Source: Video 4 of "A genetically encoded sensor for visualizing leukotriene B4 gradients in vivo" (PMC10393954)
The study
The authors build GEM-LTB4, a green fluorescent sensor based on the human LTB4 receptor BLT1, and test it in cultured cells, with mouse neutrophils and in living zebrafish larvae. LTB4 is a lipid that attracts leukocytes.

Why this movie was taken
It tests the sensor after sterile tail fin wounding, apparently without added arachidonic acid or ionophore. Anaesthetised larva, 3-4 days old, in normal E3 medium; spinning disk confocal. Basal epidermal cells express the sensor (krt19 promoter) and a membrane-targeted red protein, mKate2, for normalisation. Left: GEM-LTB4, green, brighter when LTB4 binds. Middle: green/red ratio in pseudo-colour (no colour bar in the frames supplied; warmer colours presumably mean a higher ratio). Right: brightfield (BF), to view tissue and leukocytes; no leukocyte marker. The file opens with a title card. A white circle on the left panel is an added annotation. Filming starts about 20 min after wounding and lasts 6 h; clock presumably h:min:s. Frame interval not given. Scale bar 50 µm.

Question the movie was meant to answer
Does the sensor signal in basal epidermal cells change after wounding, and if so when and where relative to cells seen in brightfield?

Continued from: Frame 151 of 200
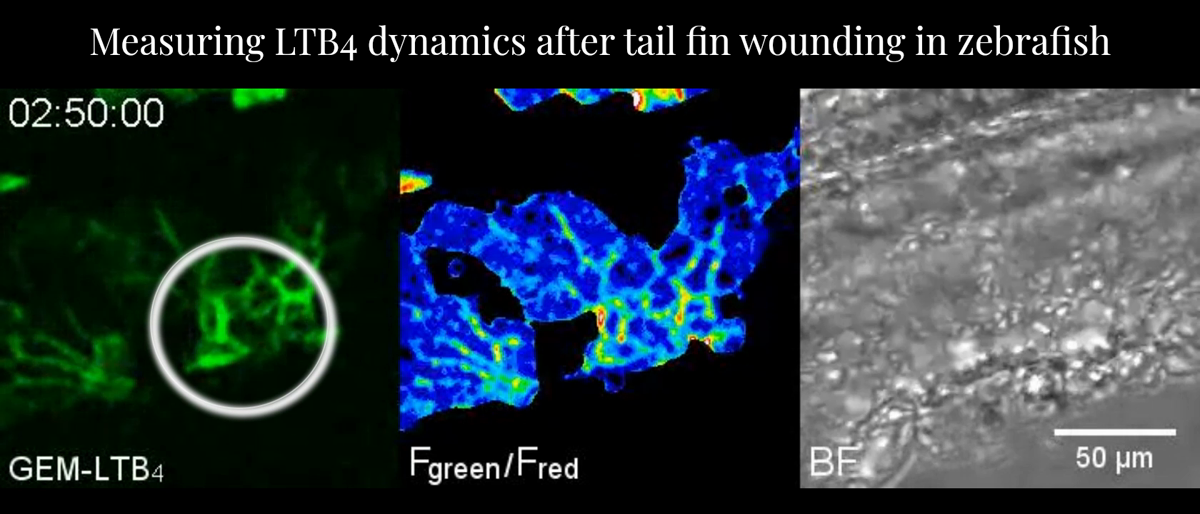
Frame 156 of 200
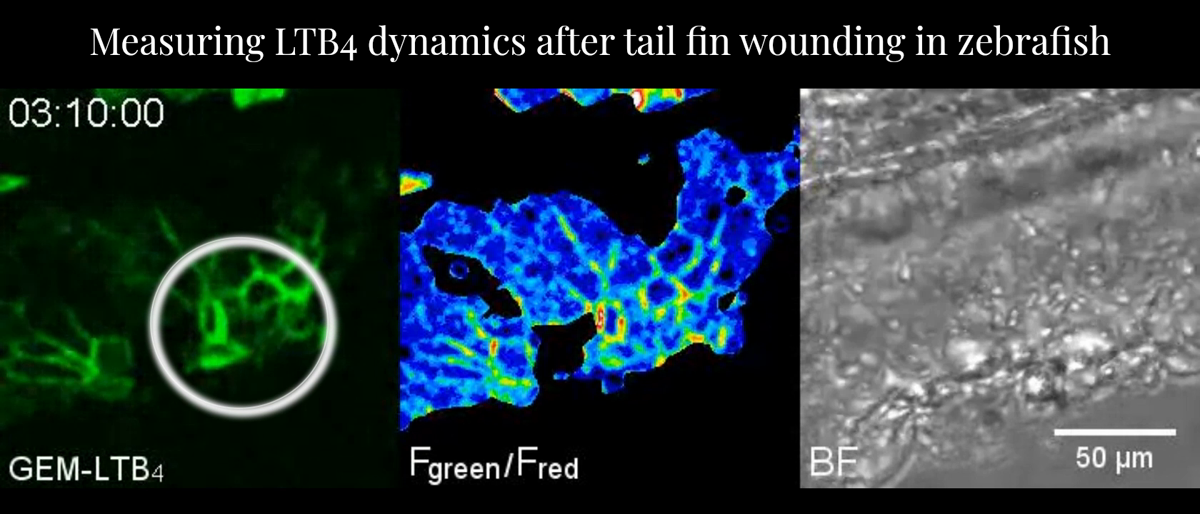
Basal epidermis near the wound shows a faint, patchy lift in sensor ratio at about 3.5 hours after wounding, this time on cell faces as well as borders. The lift is clearest in the last ten minutes. It is closer to what diffusing LTB4 should produce than the earlier line-only changes, but it also appears in patches farther back and shows no clear gradient from one source. Raw GEM-LTB4 on the faces is not obviously brighter, so weaker mKate2 or noise in the ratio could explain it.

The strongest ratios still follow borders. The arm beside the gap stays high and joins its partner into a loop around a narrow, low-ratio area, while a border farther from the gap cools in its lower part. Across the gap, raw signal now outlines a squarish cell, supporting the cell-border reading there too.

The thin extension into the gap returns, then leaves an isolated fragment, so resealing remains unproven. In brightfield, bright bodies persist at the margin, but granules behind it blur, giving no clear leukocyte arrival to match the lift.

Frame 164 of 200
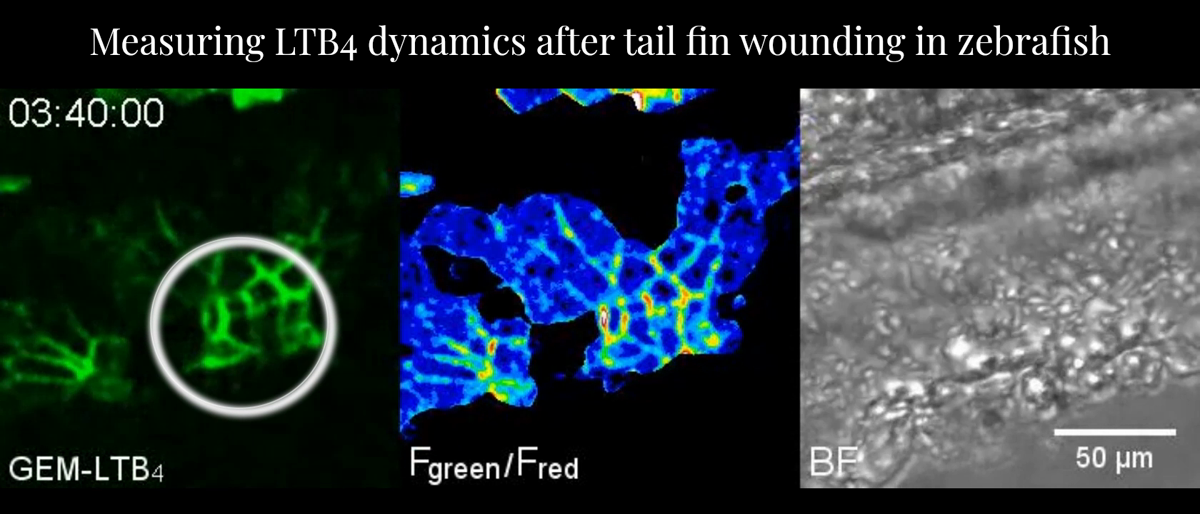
Basal epidermal cells lose the faint lift on their faces by about four hours after wounding, leaving a sharper mesh of borders around low-ratio cells and small dark centres that are probably nuclei. The loss comes mostly in the last ten minutes and spans cells near and far from the wound, so changing mKate2 signal, focus or noise explains that lift better than an LTB4 gradient.

The borders peak in turn. The arm beside the gap and a junction farther along rise first; ten minutes later the junction cools as the arm's partner strengthens, and then the partner fades too. Brief local LTB4 pulses could do this, but raw GEM-LTB4 mainly redistributes along the same borders, which still favours membrane overlap or folding. The thin extension into the gap nearly disappears again.

In brightfield, rounded granular bodies become more distinct behind the margin. Leukocytes may be gathering among debris, although refocusing contributes, and the faces of basal cells cool rather than brighten alongside them.

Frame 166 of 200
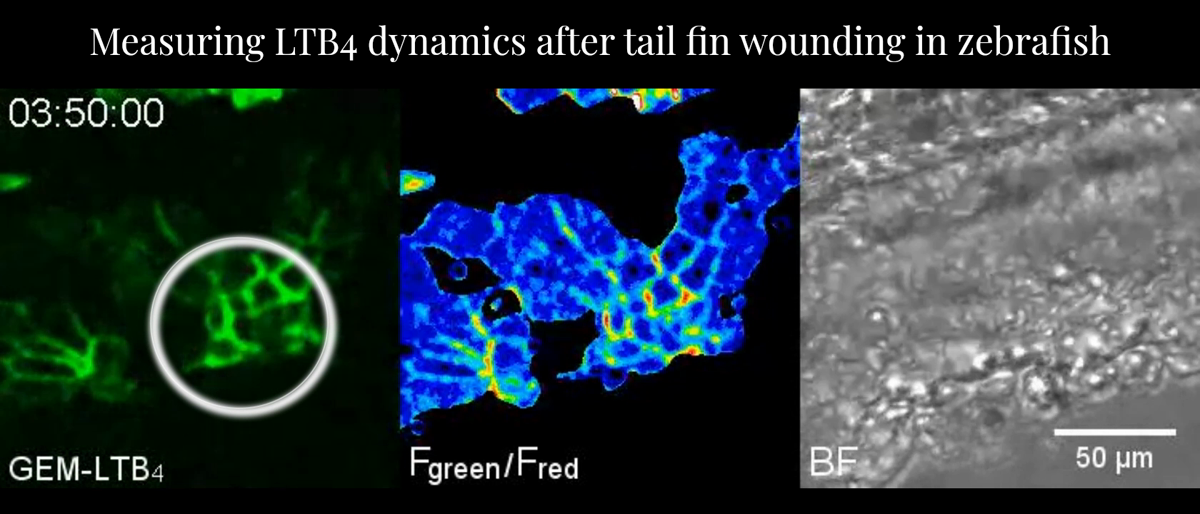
Basal epidermis at the wound margin redistributes its sensor signal again, about 4 h 10 min after wounding, with no LTB4 wave spreading back through the fin. The arm beside the gap and its partner cool while a junction farther along sharpens, reversing part of the last exchange. The border running from that junction toward the edge breaks into a diffuse, moderate ratio, and a hotspot on the edge itself lengthens. This small zone is a slightly better candidate for local LTB4 than isolated lines, but raw GEM-LTB4 there is patchy rather than broadly brighter, so shifting membrane overlap or focus still fits. Across the gap, the main border becomes more continuous.

The pointed extension into the gap reappears, and thin tissue now encloses a small opening beside the opposite patch. Protrusions could do this, but the extension's repeated loss and return favours tissue hovering near the measurable limit.

In brightfield, a bright granular mass just behind the margin fades and nearby granules blur; leukocytes may have moved, or focus changed.

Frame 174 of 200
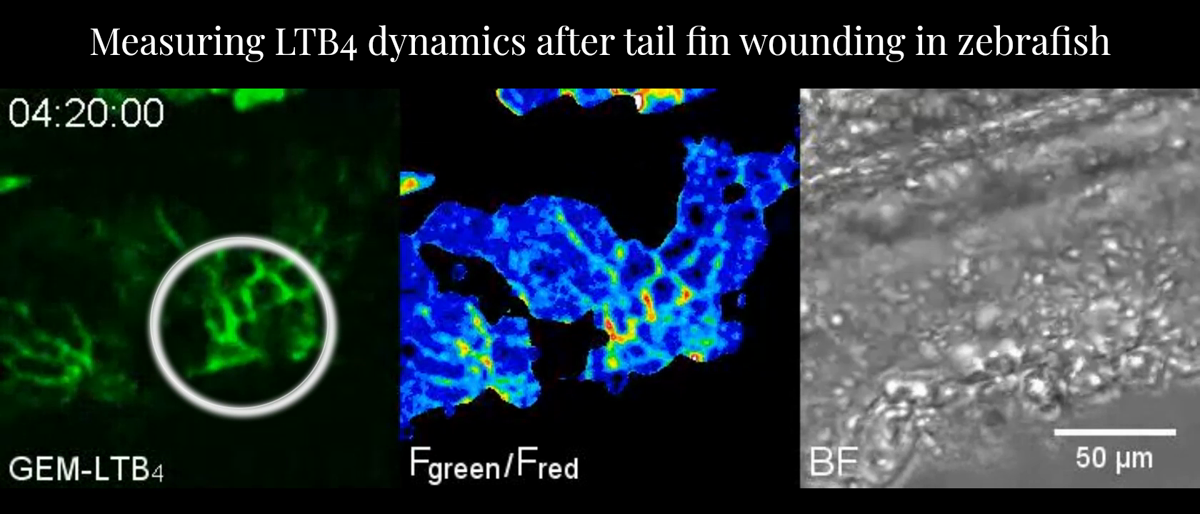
Basal epidermis at the wound margin still passes its highest sensor ratio from one cell border to another, without a travelling LTB4 front, at about 4 h 40 min after wounding. The arm beside the gap peaks first as the junction farther along cools. A border between them then strengthens, and finally the arm's peak shifts toward its base, joining its partner, as the junction partly recovers. Cell faces around these borders and near the edge end slightly higher, so a weak local LTB4 rise is possible. But patchy lifts also appear farther back, and raw GEM-LTB4 shows no matching broad gain, so changing membrane overlap or focus remains likelier.

Across the gap, the main border fragments and its fan of lines becomes a looser mesh. The thin tissue joining the two sides drops out and the pointed extension shrinks, so resealing is not supported.

In brightfield, granular bodies occupy a broader zone behind the margin. Leukocytes may be among them, but deeper fibres sharpen too, implicating focus.

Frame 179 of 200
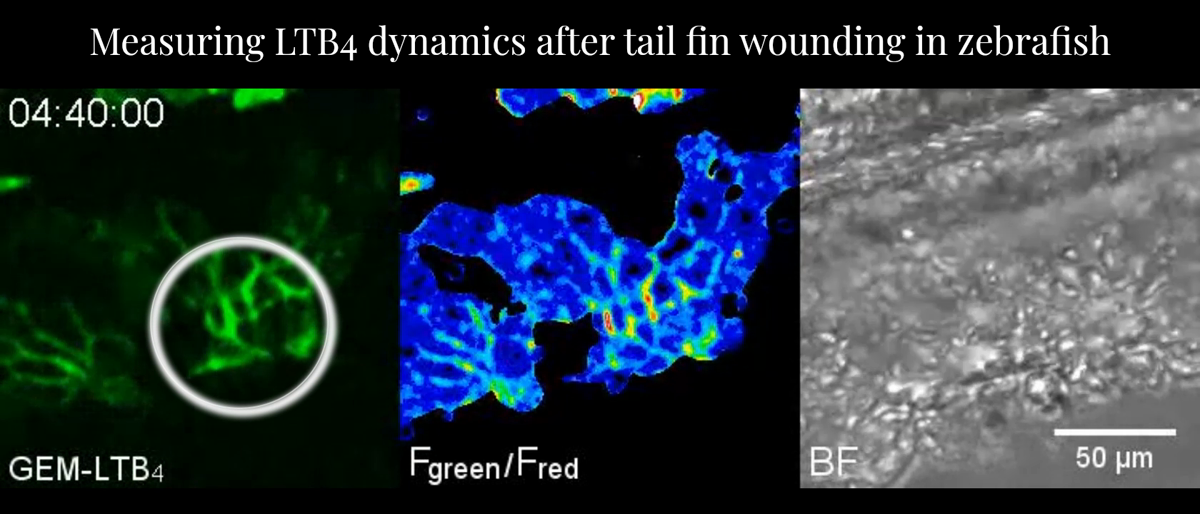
Basal epidermis at the wound margin again shifts its sensor signal between cell borders about five hours after wounding, without an LTB4 wave. The arm beside the gap peaks ten minutes before the current frame while the border next to it weakens. The arm's loop with its partner then splits into separate segments as that neighbouring border recovers into a longer line. GEM-LTB4 itself looks sharper along these borders, but cell faces end lower, so tighter membrane overlap or better focus fits better than LTB4 flooding the margin.

The edge hotspot is a partial exception: its peak falls as it broadens into a moderate-ratio patch. Local LTB4 spreading there is possible, though a flattening fold would look the same.

Across the gap, basal cells show straighter border lines. Thin tissue rejoins the two sides and the pointed extension lengthens, but both have come and gone before, so resealing remains unproven.

In brightfield, rounded bodies at the margin give way to finer, more scattered granules; refocusing probably contributes, and leukocyte movement cannot be separated from it.

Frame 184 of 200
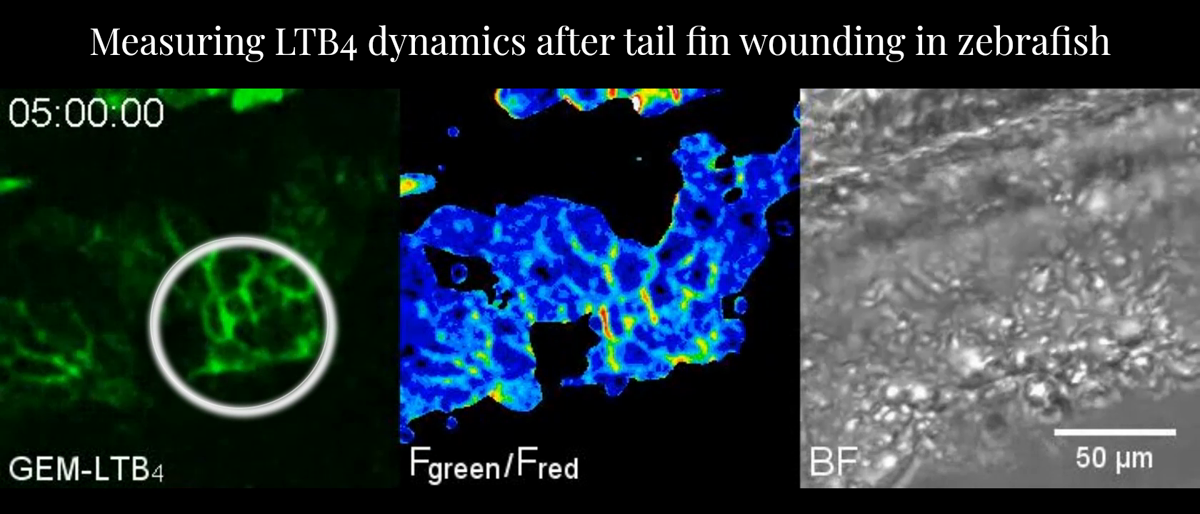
Basal epidermis at the wound margin raises its sensor ratio along the rim and the borders next to it by about 5 h 20 min after wounding, while still showing no LTB4 wave. The arm beside the gap extends step by step to meet a segment running toward the edge, as the border farther along shortens and cools. The edge patch draws out into a band along the rim instead of spreading inward, and raw GEM-LTB4 forms a more continuous line there. This weakens the earlier case for local LTB4 spreading and suggests membrane folded or thickened at the wound edge.

Cell faces near the margin rise slightly, but patchily and also farther back, so weak LTB4 binding remains only possible. Across the gap, the straight border lines break into a looser pattern.

In brightfield, rounded bright bodies return along the margin and one appears deeper in the fin. Leukocytes may be among them, but refocusing is likely too, and no graded sensor response surrounds them.

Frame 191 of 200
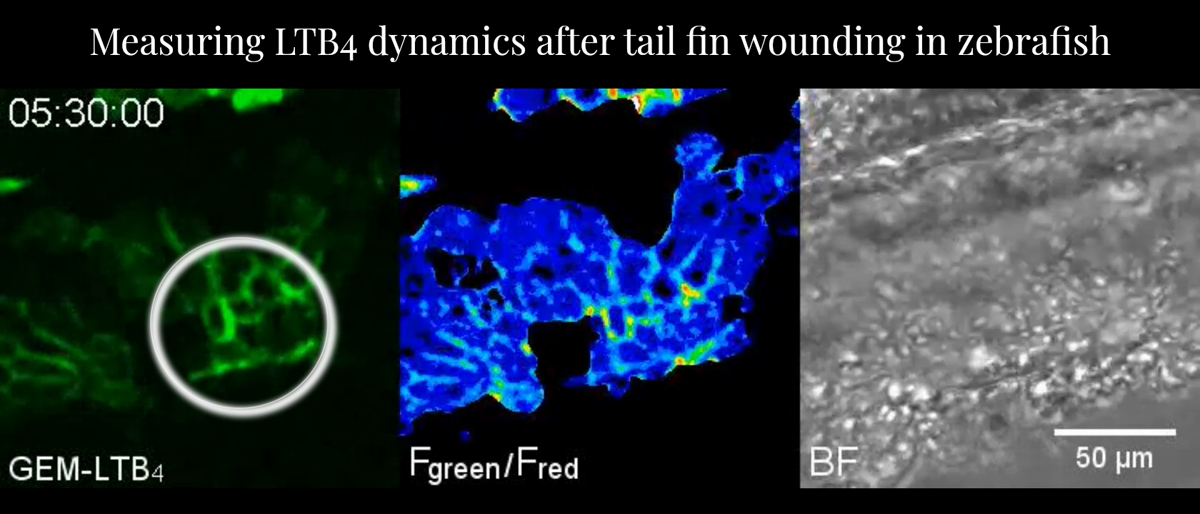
Basal epidermis cools across much of the sheet by about 5 h 50 min after wounding, ending another exchange of sensor signal between cell borders without an LTB4 wave. The arm beside the gap falls first while the next border farther along peaks. Ten minutes later the arm and its partner rejoin in a U as a junction farther along rises. In the last ten minutes the U fades, and cell faces near and far from the wound drop together. A local LTB4 source switching off should dim nearby cells most, so changing mKate2 signal or focus fits better.

Raw GEM-LTB4 supports this: across the gap its lines look straighter and clearer although the ratio there falls. Along the rim, it forms a straighter, more continuous line, probably folded or taut wound-edge membrane.

In brightfield, rounded bodies at the margin give way to finer granules again. No identifiable leukocyte arrival or departure matches the cooling.

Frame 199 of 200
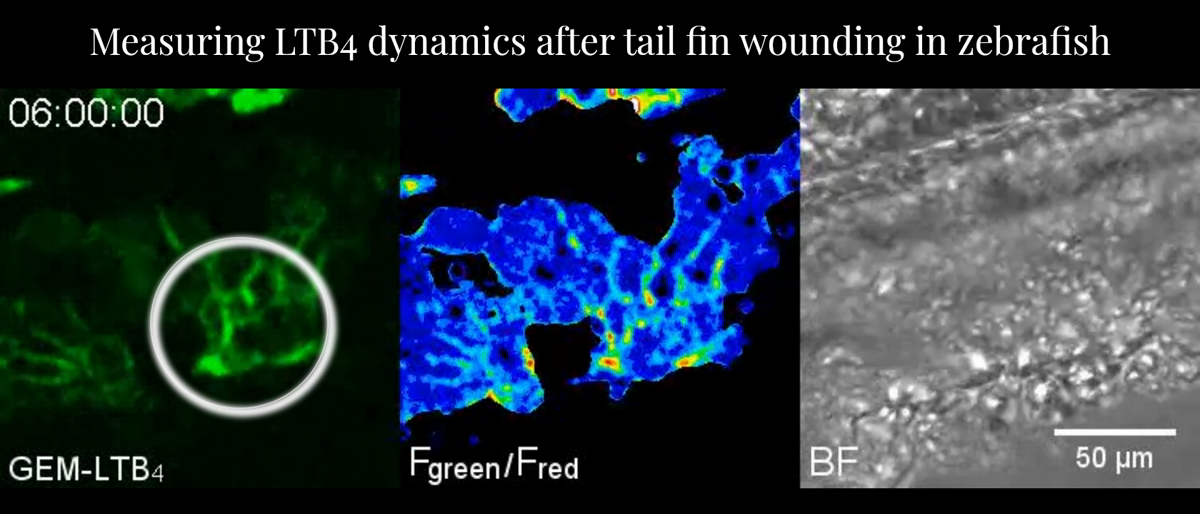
Basal epidermis beside the gap gains a new local sensor signal as filming ends, about 6 h 20 min after wounding. The U of borders first blurs as the junction farther along peaks. In the next ten minutes a broad high-ratio spot appears where the arm meets the rim, then it tightens as the junction fades. Raw GEM-LTB4 brightens there by about half, so falling mKate2 alone is unlikely to explain it, and the facing edge across the gap also rises, as a shared source could produce.

The signal still does not grade into neighbouring cells, and the circled margin as a whole reads lower than in the opening frames. The taut rim line thickens at this end into a wedge, so membrane gathering or a rounding edge cell fits at least as well as a small LTB4 source.

In brightfield, rounded bodies fill the margin more densely, possibly including leukocytes, but focus also varies. Over six hours, then, the margin's average signal rose from about 80 minutes after wounding, stayed raised until about 160 minutes with its highest ratio near 130, lifted again near 3.5 hours and then declined, while peaks moved among borders and rim. No response can be traced to identified leukocytes.

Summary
After wounding, neutrophils are known from other work to make LTB4, which draws more neutrophils to the wound (PMC7372224). Here, basal epidermal cells serve as the detector: their GEM-LTB4/mKate2 ratio should rise where LTB4 reaches them. At about 20 minutes after wounding, most cells read low, with a few high patches at the margin. At 50 minutes the signal mainly redistributes along branching lines. From about 80 minutes the circled margin brightens as a whole: raw GEM-LTB4 climbs to about 40% above the opening frames, and the ratio peaks at 120 to 130 minutes. The ratio falls by about 170 minutes although raw signal stays high, lifts again near 3.5 hours, then declines below its opening level by 5 h 50 min. Throughout, individual peaks pass between lines that probably mark basal cell borders. Late signal gathers along the rim, ending in a local rise beside the gap at 6 h 20 min. Granular bodies come and go in brightfield.

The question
The movie answers this partly. The sensor signal does change: a broad rise at the margin from about 80 minutes (frame 124), highest around frames 134 to 136, a second lift near frames 156 to 161, and a small rim signal at the end (frame 199). The authors' legend places the increase slightly later, from clock 1:20, about 100 minutes after wounding, and reports such responses in only 3 of 10 larvae. Raw GEM-LTB4 and the ratio rise together, which favours LTB4 over loss of mKate2. But much of the frame-to-frame change is shared with basal cells far behind the margin, and bright cells over 100 µm away also gain ratio, so focus or another field-wide change may contribute. The relation to leukocytes is not answered, because granular bodies share the margin but cannot be identified, tracked or matched to a response. The title's claim of release from neutrophils therefore needs other evidence.

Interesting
First, the highest ratios settle on probable basal cell borders while cell faces stay lower. The study's companion movie helps here: with arachidonic acid and ionophore, the working sensor rises across many neighbouring cells near the wound, most strongly on borders. The binding-dead sensor, and the working one with LTB4 synthesis blocked by zileuton, show no such rise yet still have high-ratio borders and wound-edge patches. Bright borders alone are therefore neither evidence for LTB4 nor against it; only a change in level counts. I am fairly sure of this. Filming the binding-dead sensor for six hours after wounding alone, with z-stacks, would test the rise seen here.

Second, the gap in the measurable epidermis persists for six hours while thin extensions repeatedly appear and vanish, and the rim becomes a straighter line. The edge may be under tension without resealing, although low expression could mimic a gap. Confidence is low to moderate; actin and myosin reporters, with laser cuts to the rim, would test it.

Third, bright granular bodies are present in the fin from the opening frames, change place within ten minutes, and from about 160 minutes granular texture becomes modestly stronger 60 to 100 µm behind the edge. They may be crawling leukocytes mixed with debris, but none carries a sensor halo. Confidence is low. A spectrally separate neutrophil marker, faster imaging and LTA4 hydrolase loss would help distinguish these.

